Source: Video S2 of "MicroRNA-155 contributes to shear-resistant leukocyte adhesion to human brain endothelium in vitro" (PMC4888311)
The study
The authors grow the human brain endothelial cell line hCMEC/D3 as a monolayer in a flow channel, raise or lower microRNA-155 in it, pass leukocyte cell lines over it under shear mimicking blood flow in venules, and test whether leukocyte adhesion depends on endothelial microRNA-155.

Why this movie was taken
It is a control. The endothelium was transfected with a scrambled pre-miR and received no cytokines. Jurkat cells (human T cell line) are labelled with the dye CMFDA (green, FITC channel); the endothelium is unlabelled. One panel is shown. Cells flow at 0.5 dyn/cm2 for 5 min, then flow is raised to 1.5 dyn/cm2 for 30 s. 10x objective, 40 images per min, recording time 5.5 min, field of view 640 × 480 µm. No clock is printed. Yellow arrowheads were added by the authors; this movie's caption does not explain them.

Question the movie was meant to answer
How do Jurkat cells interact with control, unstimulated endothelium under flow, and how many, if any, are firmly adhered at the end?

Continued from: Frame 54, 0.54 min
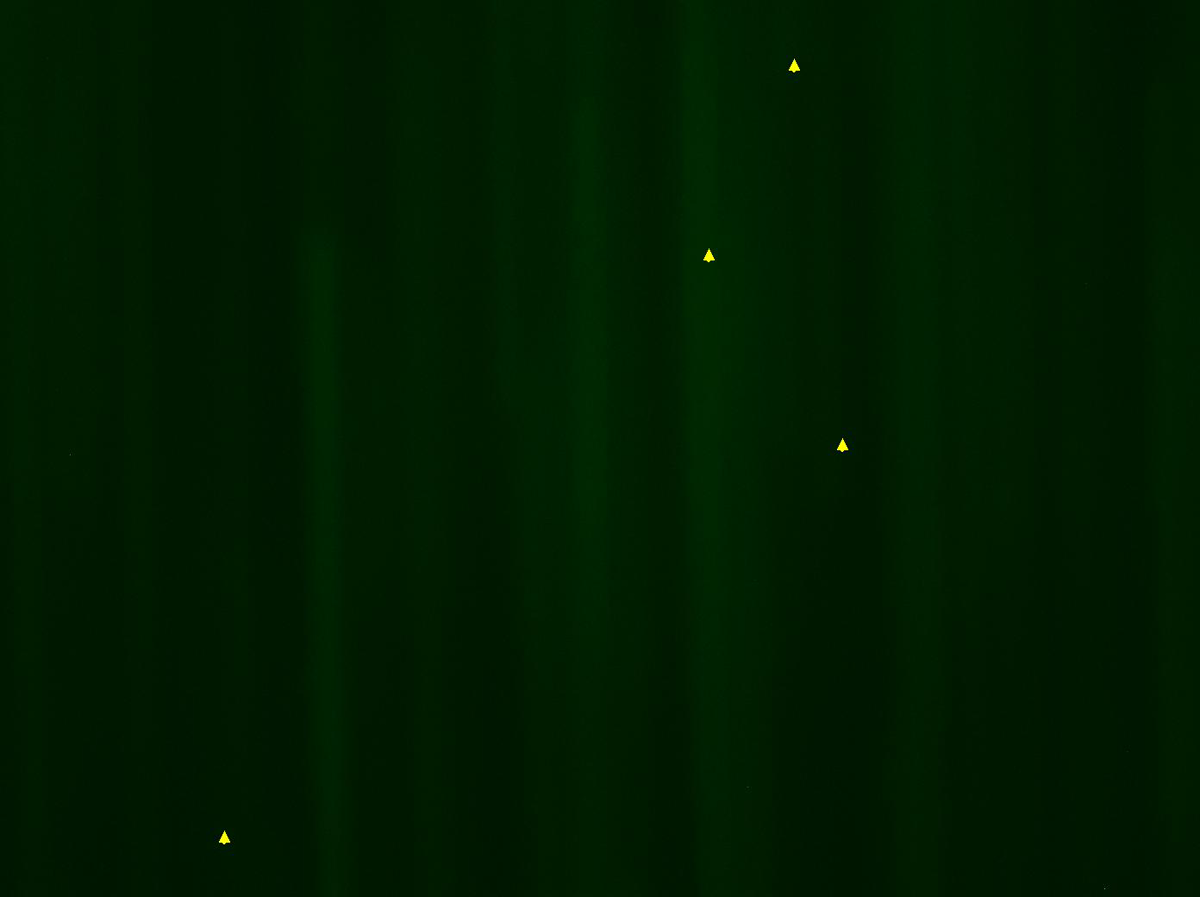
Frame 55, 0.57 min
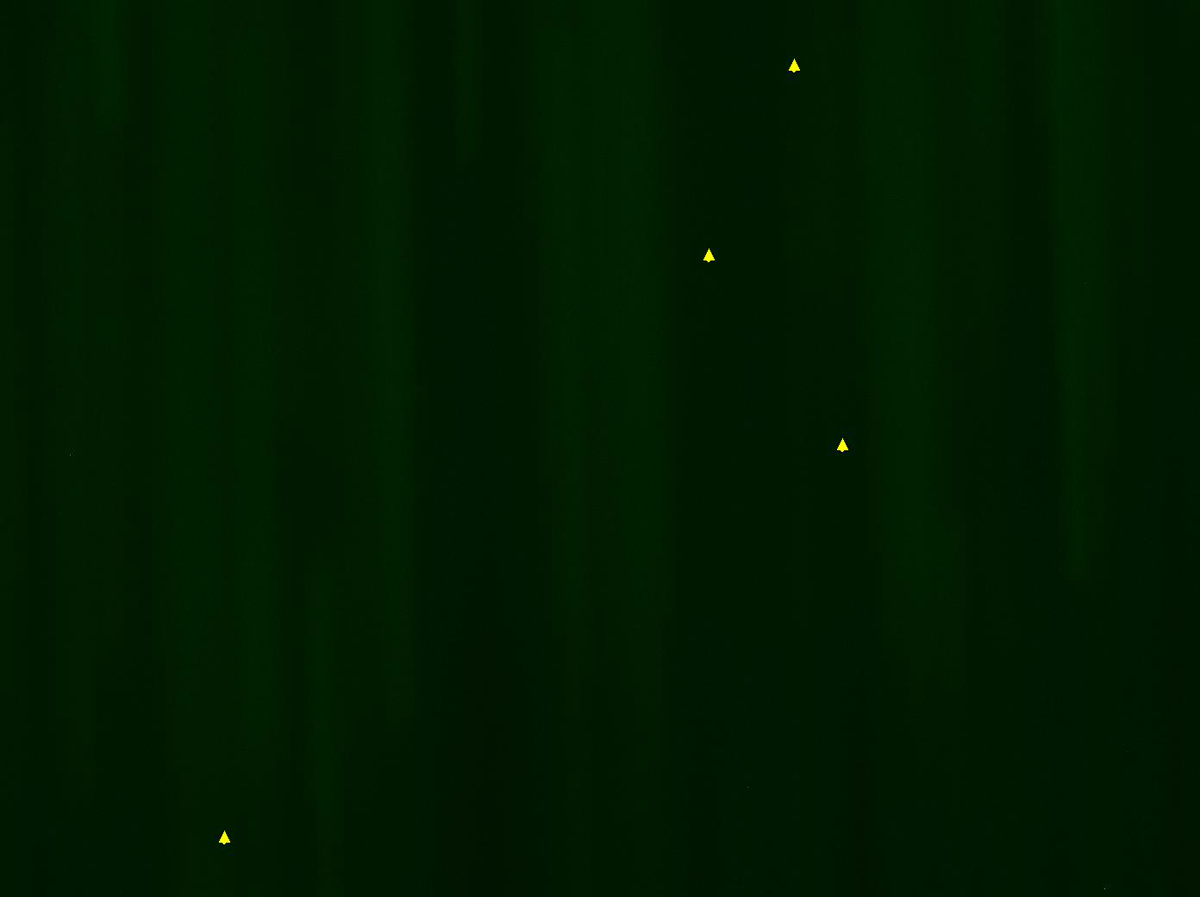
Jurkat cells are probably still being carried over the endothelium without being captured. All the CMFDA bands have been replaced in 1.5 s, and none now crosses the second arrowhead, which supports my reading that separate cells passed there rather than one rolling.

The narrow streak that began partway along the field has a successor on almost the same path, again running out of the far edge. Its inner end now lies much closer to that edge. In either flow direction, a cell already on its way through could not leave this second trace, so it is probably a new cell.

Another streak, about 20 µm wide, enters the field and stops sharply after about 300 µm. If one cell made it within a single image interval, that cell moved at 200 µm/s or more, close to free-flow speed near the wall and far above typical rolling.

No round cell is held anywhere, so firm adhesion has still not been seen.

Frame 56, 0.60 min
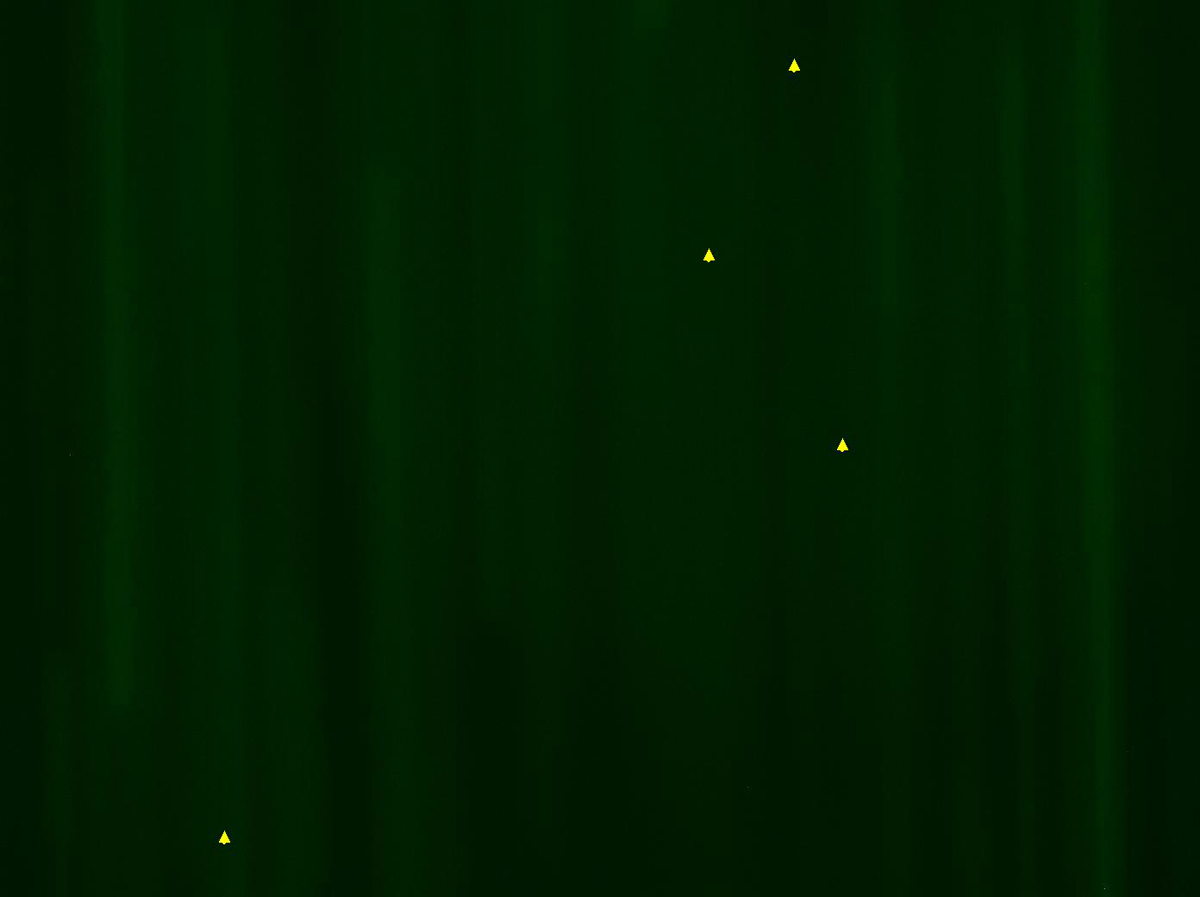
Jurkat cells are probably still being carried over the endothelium at close to fluid speed, with none captured. In 1.5 s the CMFDA bands have been replaced again. One new streak, about 20 µm wide, enters the field and stops sharply after nearly 400 µm. If one cell made it within an image interval, that cell moved at about 250 µm/s or more, again too fast for typical rolling.

A brighter band now spans the whole field close to the path of the streak that previously stopped after about 300 µm. A second cell following a similar streamline is the likeliest explanation, since a cell slowed by endothelial bonds should leave a shorter trace, not a longer one.

Another band begins partway along the field, so these ends still fit individual cells caught at the start or end of an exposure. No round cell is held at any arrowhead, and wall contact remains unproven.

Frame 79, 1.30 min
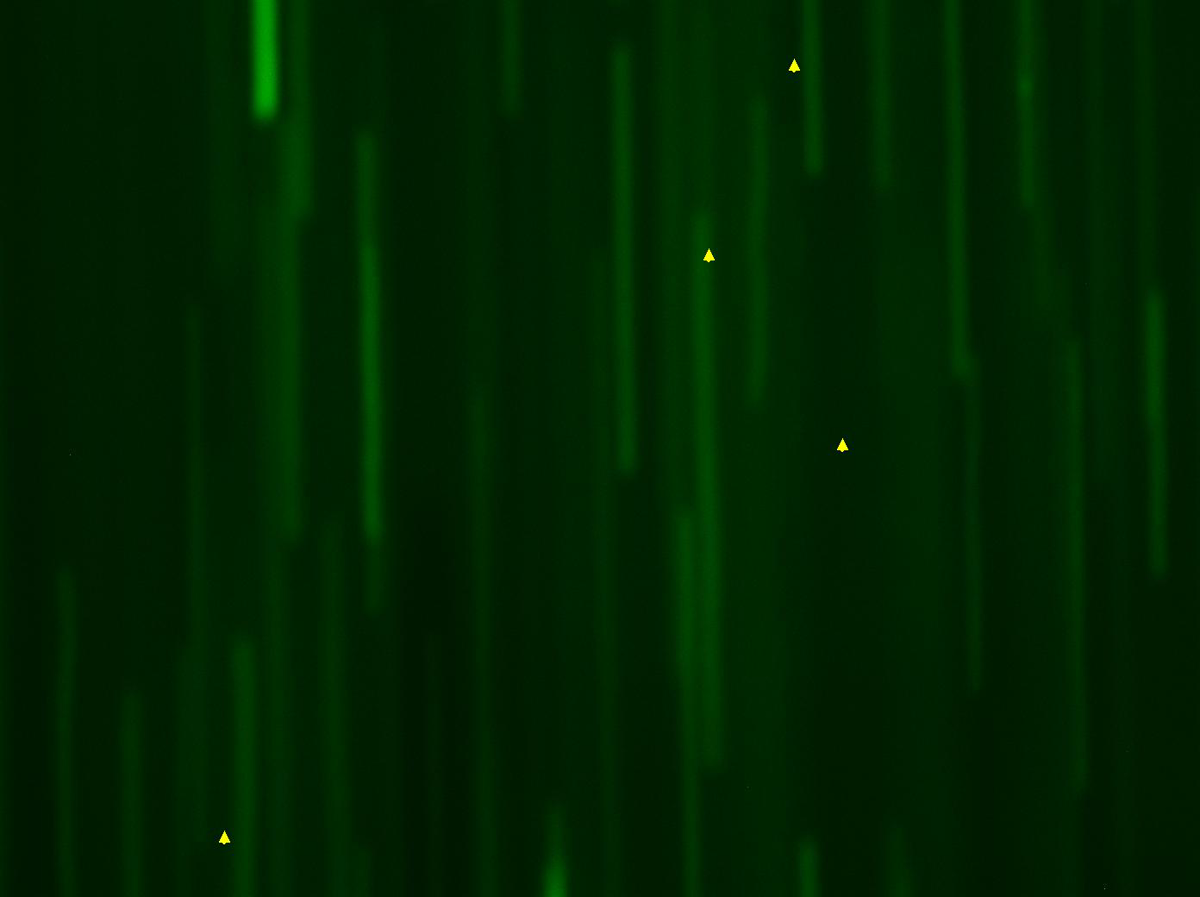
Jurkat cells are now probably reaching the layer next to the endothelium, and one has probably been slowed by it, but still none is captured. The broad CMFDA bands have given way, from about 0.9 min onward, to many streaks roughly 10 to 15 µm wide, close to one Jurkat diameter. Because they recur in every later image, I now favour a real shift toward the wall over a few stray low cells, though refocusing could contribute. Settling would produce it, as would travel time: midstream cells arrive first, and those in the slow wall layer later.

Complete streaks are mostly about 150 to 300 µm long, implying at least 100 to 200 µm/s if each was made within one image interval. Free cells almost touching the wall would move about this fast, so their travel needs no selectin or integrin bonds. At 1.24 min, however, one trace about 160 µm long brightens strongly over about 50 µm partway along, most simply a cell that slowed there and was released within the exposure; a clump could look similar. A wider, wavy-edged trace at 1.18 min was probably a small clump tumbling past; it too was swept away.

A streak passes the second arrowhead without stopping. Wall contact is now likely, but firm adhesion remains unseen.

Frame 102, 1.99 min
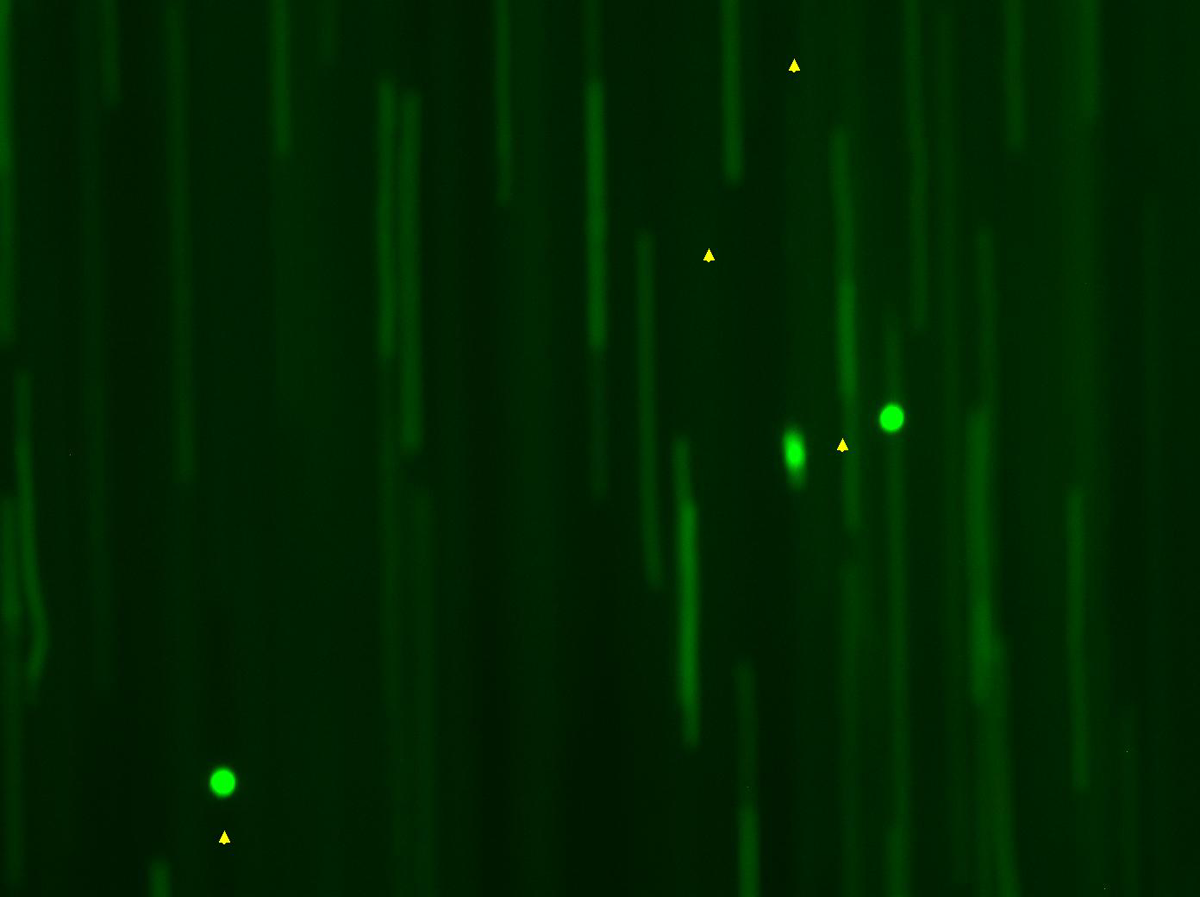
The unstimulated endothelium has now captured its first Jurkat T cells, after more than a minute without a lasting hold. A cell upstream of the lowest arrowhead crept about 25 µm between 1.54 and 1.66 min, then held its place for the remaining 20 s. Another, beside the third arrowhead, was already tethered but slipping at 1.63 min: it slid about 37 µm by the next image, 4 µm more, then stayed put. Both are round and in focus, so they are at the wall. Most contacts still fail: a cell slowed at 1.39 min slid about 67 µm by 1.42 min and was gone in the next image, and dozens continue past as streaks. A third bright cell is now slightly smeared along the flow, so it is slowed but not arrested.

Sliding followed by arrest suggests bonds accumulating, probably Jurkat LFA-1 or α4β1 with basal ICAM-1 or scarcer VCAM-1. Binding to matrix exposed in monolayer gaps is also possible, since the endothelium is unseen. The lowest arrowhead probably does mark an arrest site, as first suspected. The 1.5 dyn/cm2 step has yet to test these bonds.

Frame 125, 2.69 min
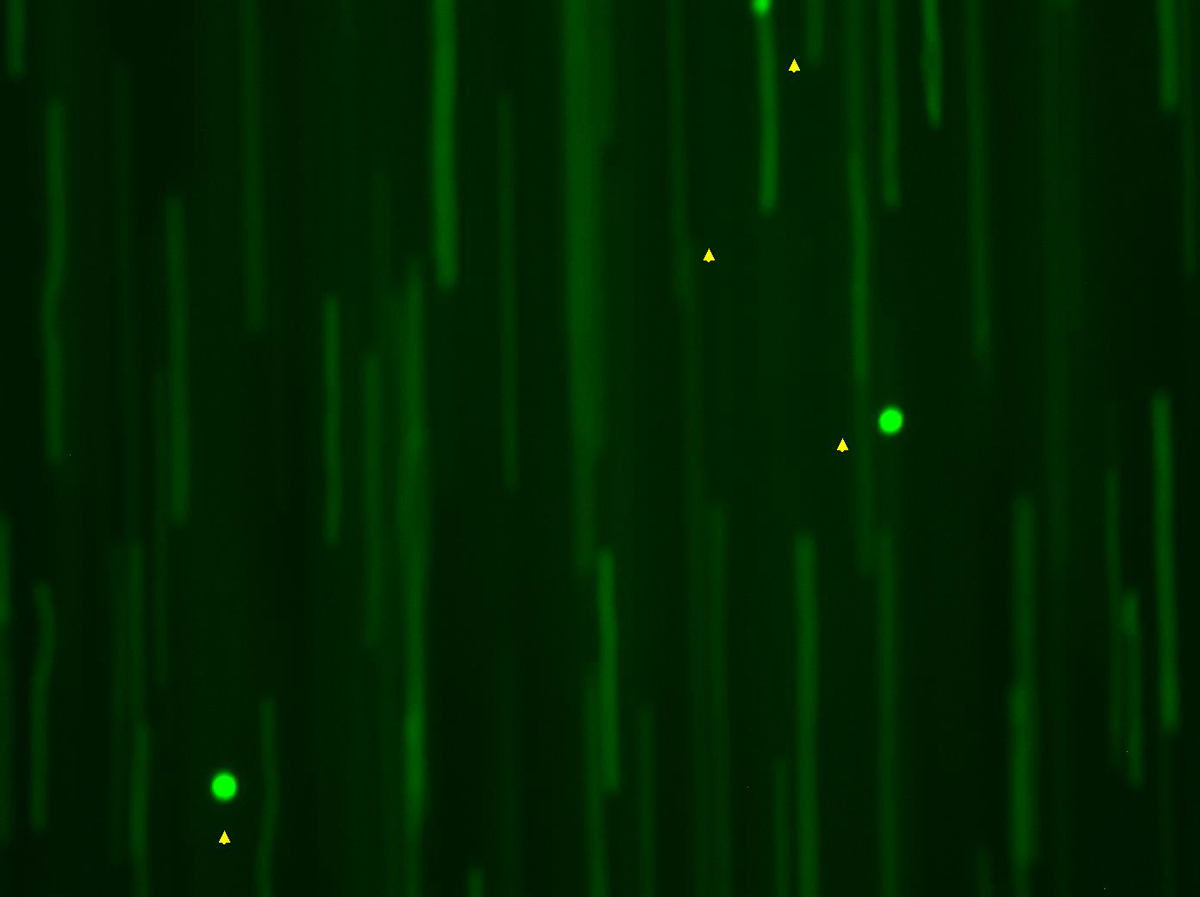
The unstimulated endothelium holds its two captured Jurkat cells but gains no lasting third, because new contacts break within seconds. Over 42 s the cells near the lowest and third arrowheads shift only about 2 µm and 1.5 µm. Both move downstream, so this could be slight creep under shear or stage drift.

The smeared cell near the third arrowhead was gone in the next image, so it never arrested. Three other round cells, seen from 2.30, 2.57 and 2.63 min, each lasted only two images, slipping about 4, 11 and 11 µm downstream between them before leaving. At 2.69 min a bright spot at the field's upstream edge trails a streak about 110 µm long downstream, probably a cell held briefly and then released during the exposure.

Contact with the wall is therefore frequent, and stabilization is probably the limiting step: most cells slip and let go, perhaps because they form too few integrin bonds with basal ICAM-1 or scarcer VCAM-1. Differences among Jurkat cells or local patches of endothelium could explain the two that hold.

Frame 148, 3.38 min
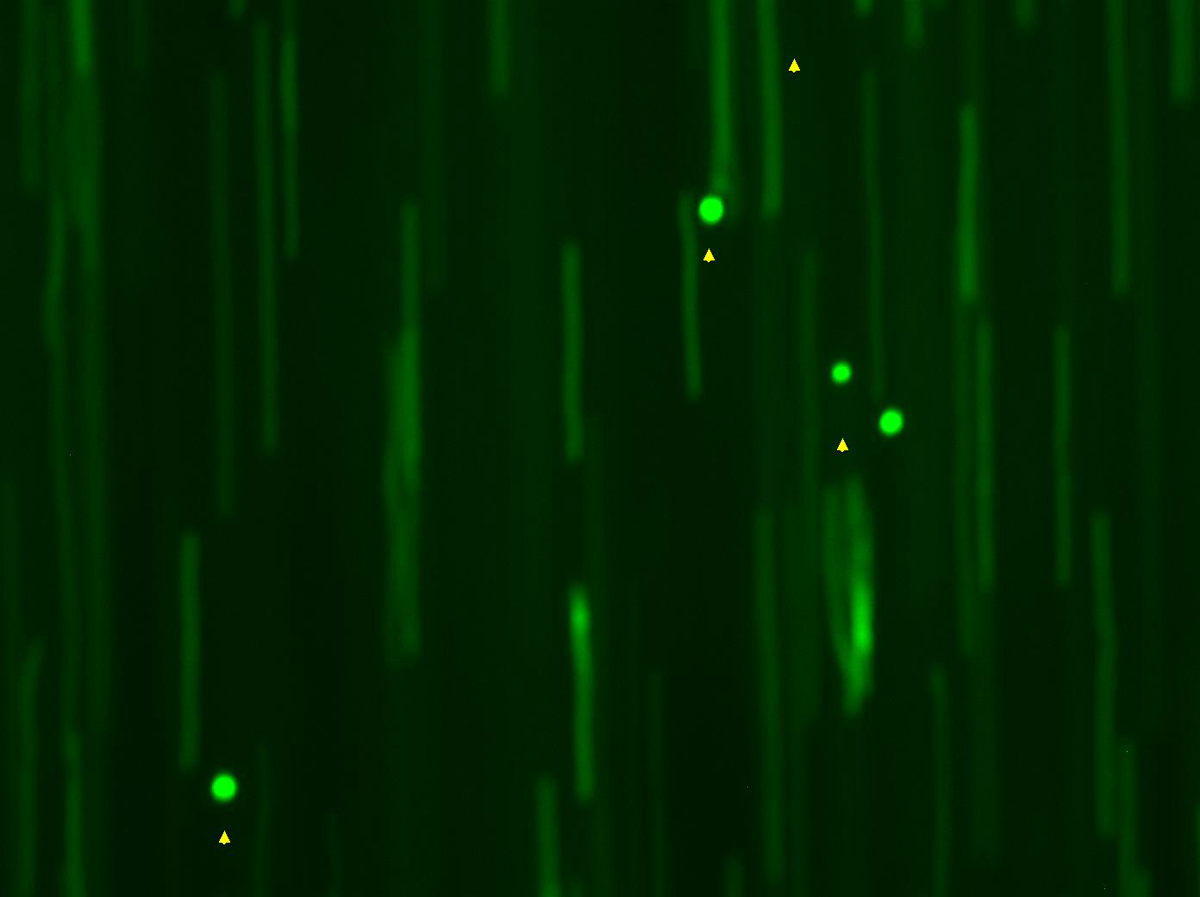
The unstimulated endothelium has now captured a third Jurkat cell and slowed a fourth, so attachments build up gradually despite frequent failures. The third appeared just upstream of the second arrowhead between 2.81 and 2.93 min, then crept about 7 µm downstream over 27 s, fastest at first. The two older cells shifted only about 1 µm meanwhile, so this is not stage drift. Shear is probably peeling bonds at its rear while new integrin bonds form ahead, until enough hold.

The fourth, a smaller cell seen from 3.26 min, moved about 30 µm in 7 s. At roughly 4 µm/s, some 25 to 50 times slower than the streaking cells, it must be tethered, by rolling or creeping, but is not yet arrested. It is heading for the third arrowhead, which therefore probably marks this cell rather than the neighbour I assigned to it.

A looping, split trace downstream is probably a tumbling cell clump. Most other cells still sweep past.

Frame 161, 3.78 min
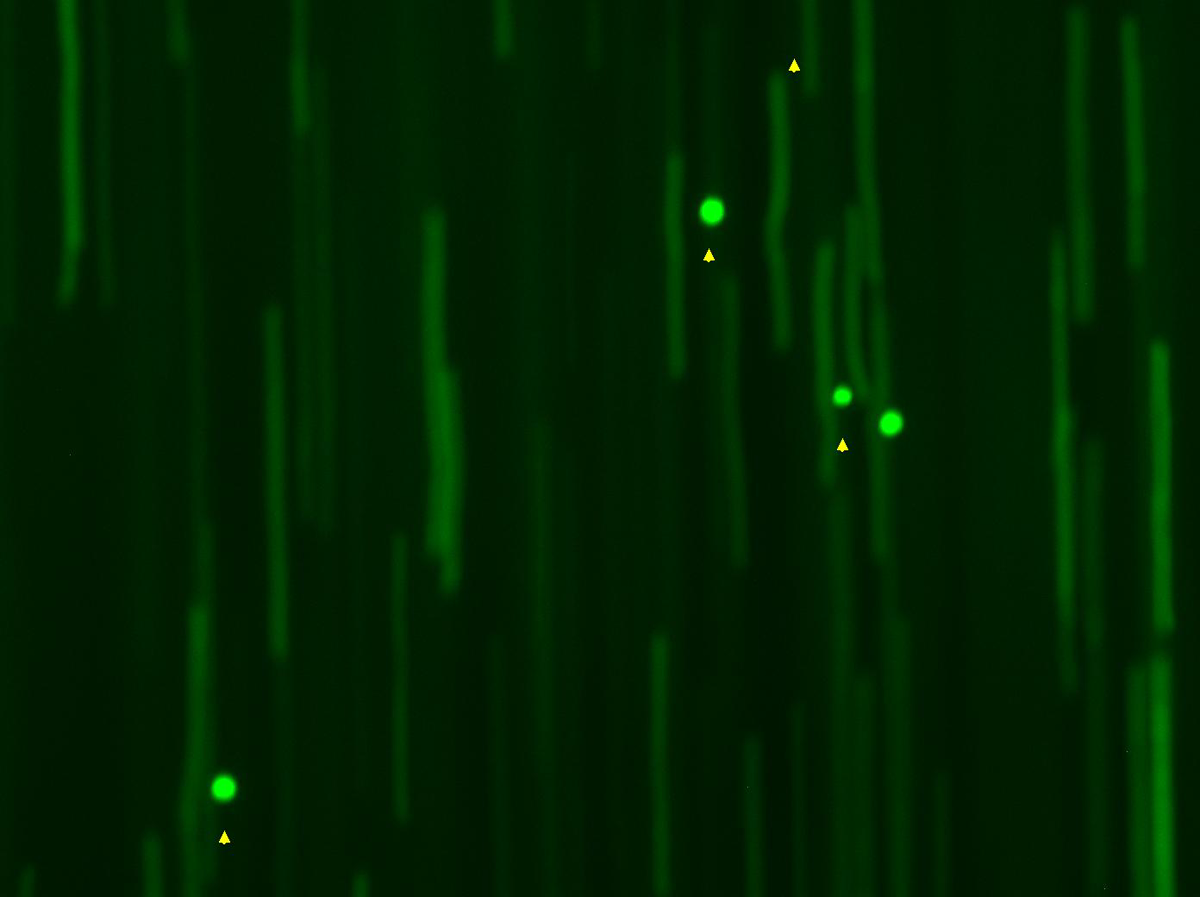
The unstimulated endothelium has now arrested its fourth Jurkat cell, the small one that was tethered and moving toward the third arrowhead. It slowed from about 4 µm/s to roughly 2 µm/s over the first four seconds, then crept about 3 µm more and has held almost still since about 3.6 min. Such braking suggests bonds forming faster than shear breaks them, probably LFA-1 or α4β1 strengthening on basal ICAM-1 or scarcer VCAM-1. Its smaller size may help, since drag falls with cell area. It now sits as far upstream of its arrowhead as the other marked cells do, supporting my reassignment.

The third cell has stopped creeping: it shifted no more than the two oldest, under 1 µm, so its adhesion has probably matured too. No further cell was captured in these 24 s, although many swept past, so arrest remains rare. The uppermost arrowhead is still empty, and the 1.5 dyn/cm2 test is yet to come.

